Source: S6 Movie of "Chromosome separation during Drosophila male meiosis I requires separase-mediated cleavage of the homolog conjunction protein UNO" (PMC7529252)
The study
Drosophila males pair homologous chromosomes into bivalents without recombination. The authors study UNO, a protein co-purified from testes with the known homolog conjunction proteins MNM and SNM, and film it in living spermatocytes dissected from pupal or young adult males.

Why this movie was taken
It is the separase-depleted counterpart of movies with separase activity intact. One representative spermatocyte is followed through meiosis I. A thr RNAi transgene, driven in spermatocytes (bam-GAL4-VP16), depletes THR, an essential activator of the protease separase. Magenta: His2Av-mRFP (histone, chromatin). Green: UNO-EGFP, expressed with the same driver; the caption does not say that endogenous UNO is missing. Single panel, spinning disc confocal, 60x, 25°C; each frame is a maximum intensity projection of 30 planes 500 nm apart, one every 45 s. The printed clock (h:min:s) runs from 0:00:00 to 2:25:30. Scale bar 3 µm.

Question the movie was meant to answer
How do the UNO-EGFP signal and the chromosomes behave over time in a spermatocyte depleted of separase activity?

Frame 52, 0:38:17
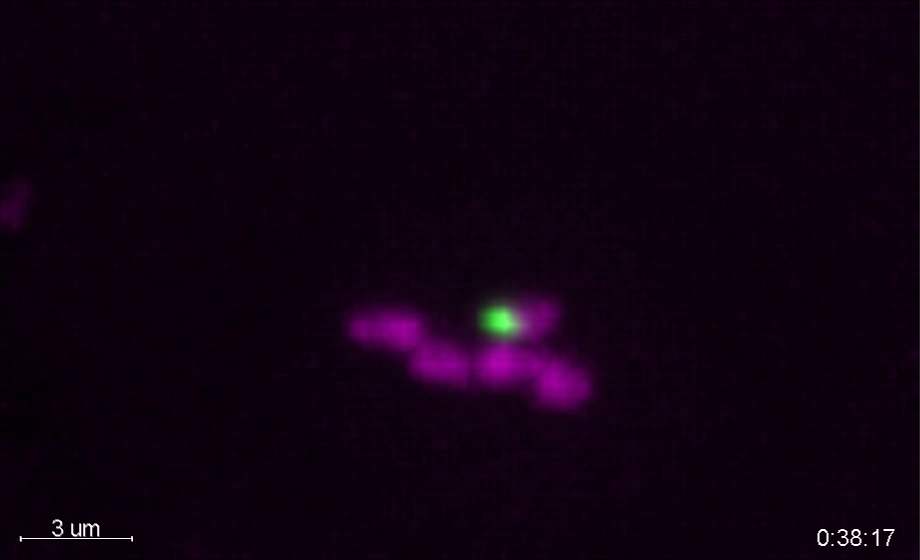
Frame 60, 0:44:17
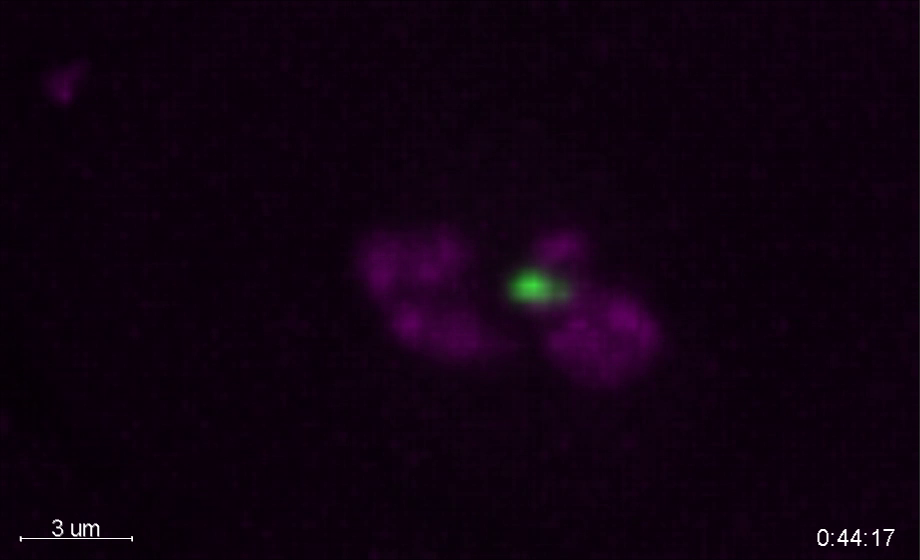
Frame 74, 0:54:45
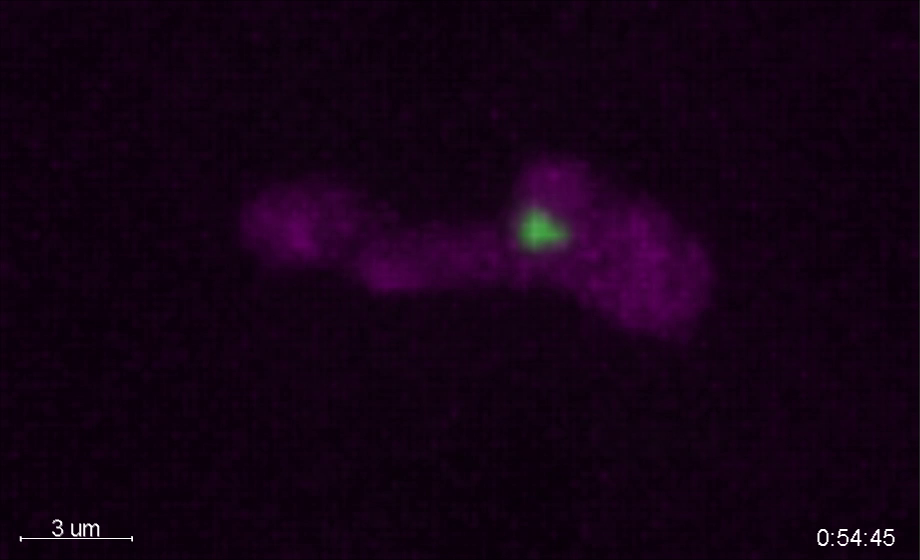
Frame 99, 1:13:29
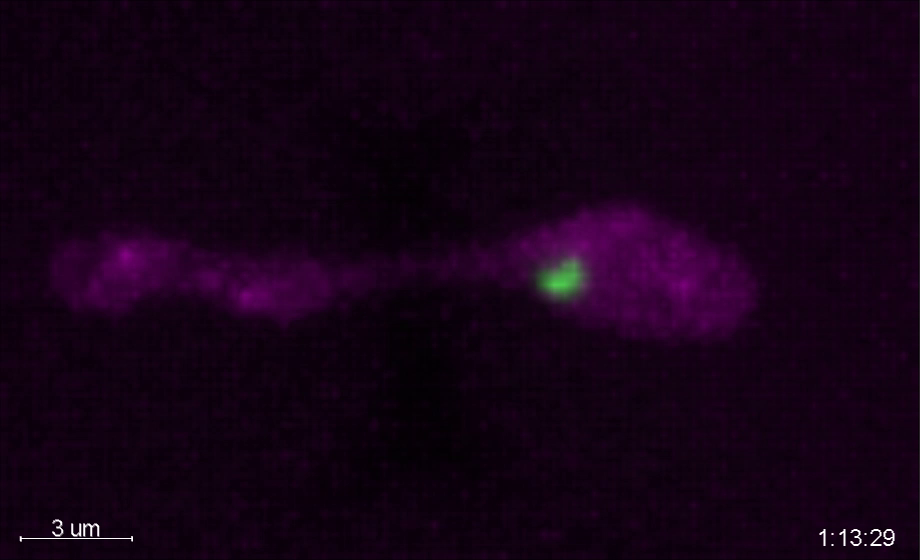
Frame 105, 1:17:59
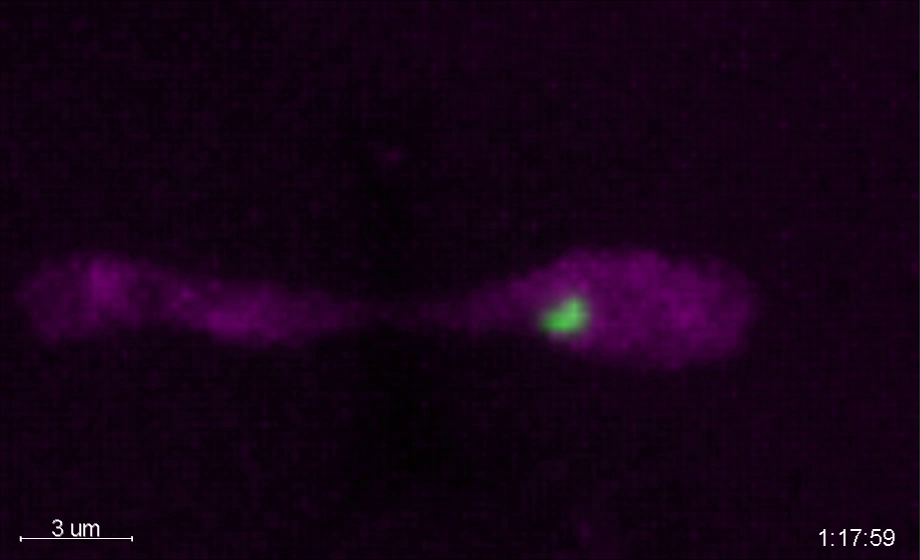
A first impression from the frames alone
X-Y appears to go whole to one daughter instead of being stretched across the bridge. Seen: from 0:33 to 0:45 the UNO spot has resolved chromatin on only one side. It is briefly drawn out at 0:41:18 with a tail toward that chromatin, then moves with the larger mass. From 0:57 it sits at the bridge base and never enters the constriction, and no UNO spot appears in the smaller mass. Established: a bioriented bivalent should have its linkage between two homologs pulled apart. Inference: either X-Y was never stably bioriented (both kinetochores facing one pole), or one pole lost its grip and the conjoined pair recoiled. The first would make conjunction failure give sex-chromosome nondisjunction without a bridge. The X-Y identity rests on spot brightness and position, not on a probe.

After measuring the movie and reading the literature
Joined sex chromosomes seem to stay one side
In the one filmed fly sperm-forming cell depleted of separase activity, the spot that glues X to Y ended up in one daughter nucleus, probably with both sex chromosomes, an error that earlier work on this depletion would lead one to expect.

Fly spermatocytes hold X and Y together by a protein glue at their rDNA. UNO marks it as one bright dot, and separase must cut it. With separase activity depleted, a bioriented X-Y pair should be pulled from both sides. The reader saw the dot go with one daughter instead. The decisive tests, X and Y probes and kinetochore markers, cannot be run on this movie, and it is one cell.

What is seen holds. From frame 47 the dot has resolved chromatin on its right only. It lengthens briefly near frame 56, to 40 px from 33. Between the masses (0 left, 1 right) it moves from 0.85 to 0.64 by frame 58, then back to 0.83 at frame 84 and about 1.0 after frame 156, without crossing the furrow. No second dot appears in the smaller mass.

Whether both sex chromosomes went with it is an inference. The prometaphase X-Y body has 17.6% of the histone signal and the anaphase nub 16-19%. That favours a whole bivalent. Two measurements pull the other way. Without the dot's pixels, the nub falls from about 12% to 9.6% by frames 53-54, midway between half and whole. And the two masses differ little in frames 56-60, 1.11-1.14 without the dot, against 1.16 in one control frame; only later do they reach 1.4-1.7. Some late inequality may come from bridge chromatin. I put whole X-Y inheritance at about 65%.

The cause is untested. The excursion and withdrawal fit two-way tension followed by release, but also a poorly attached pair that lagged. 'Without a bridge' does not describe this cell, which has a massive, apparently autosomal bridge.

Where separase works, 2 of 2 control movies lose the dot and form similar daughters. With uncleavable UNO, one cell keeps its dot in or beside one mass, one keeps it on the bridge, and one ends too early. So one-sided retention is not a rule.

Source figure 5B appears to show this cell with its dot ending in one nucleus, undiscussed. The same paper reports X-Y lagging and often forming its own nucleus with uncleavable UNO. The 2016 study of this depletion found the dot associated with the bridge in 94% of bridged cells, in one daughter when no bridge was obvious, and variable chromatin afterwards. It scored X and Y by FISH in a supplement I could not see. What is left as new is a single trajectory and a rough share estimate: a modest case of an expected error.

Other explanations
1. One homolog is hidden behind the spot or autosome, or drawn thinly leftward (about 25%). For: overlap in frames 52-54, spot-free share of 9.6%, near-equal masses in frames 56-60. Against: nub share in frames 50-52; nothing resolved to the left.
2. X or Y chromatin lies in the bridge while the dot marks only the pairing site at its base (about 15%, overlaps 1). For: in THR-depleted tef mutants X and Y signals are invariably on the bridge. Against: this bridge appears to grow from lower blobs, away from the nub.
3. Late inequality comes from bridge and autosomal chromatin being shared unevenly (about 20%, can coexist with the favoured reading). For: inequality grows after the bridge forms. Against: four similar other blobs, two per side, before it.
4. Drift or display artefact (under 3%): position is measured relative to the masses.

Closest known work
Nearest: PMC4847790 (Blattner 2016, opened in passages). Same depletion: MNM/SNM spots persist (209 telophase I cells fixed, 76 filmed); spot on the bridge in 94% of bridged cells, always in one daughter nucleus in cells without an obvious bridge (6%); highly variable chromatin in prometaphase II. Its X/Y FISH after THR depletion with normal conjunction is in its S6 Fig, which I could not view and which may already report both sex chromosomes in one daughter. What is left as new: one cell's spot trajectory and a histone-share estimate.
PMC7529252 (source, opened): THR-depleted dot ends in one nucleus (Fig 5B), not discussed; UNOnc leaves XY lagging.
PMC9767379 (opened in passages): uncleavable UNO-TEV, same persistence and bridging; XY partition not in passages read.
PMC7529219 (commentary, opened in passages): release needs separase; no partition data in passages read.
PMC5957430 (not opened, search abstract): biorientation normally within ten minutes.

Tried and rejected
Second UNO spot in the smaller mass: none. Thread from spot to left mass: not resolved, modest contrast. Automatic watershed merged nub and autosome in frames 53-54; redone with hand seeds. Mass ratio as proof of whole XY: weakened, since frames 56-60 give 1.11-1.14 without the spot and frames 64-73 overshoot. Automatic splitting failed for S7 and early S8, so those are by eye. Most control ratios were cut from the output, leaving one value. Bleed-through could not be isolated because the spot overlaps chromatin in frames 1-3.

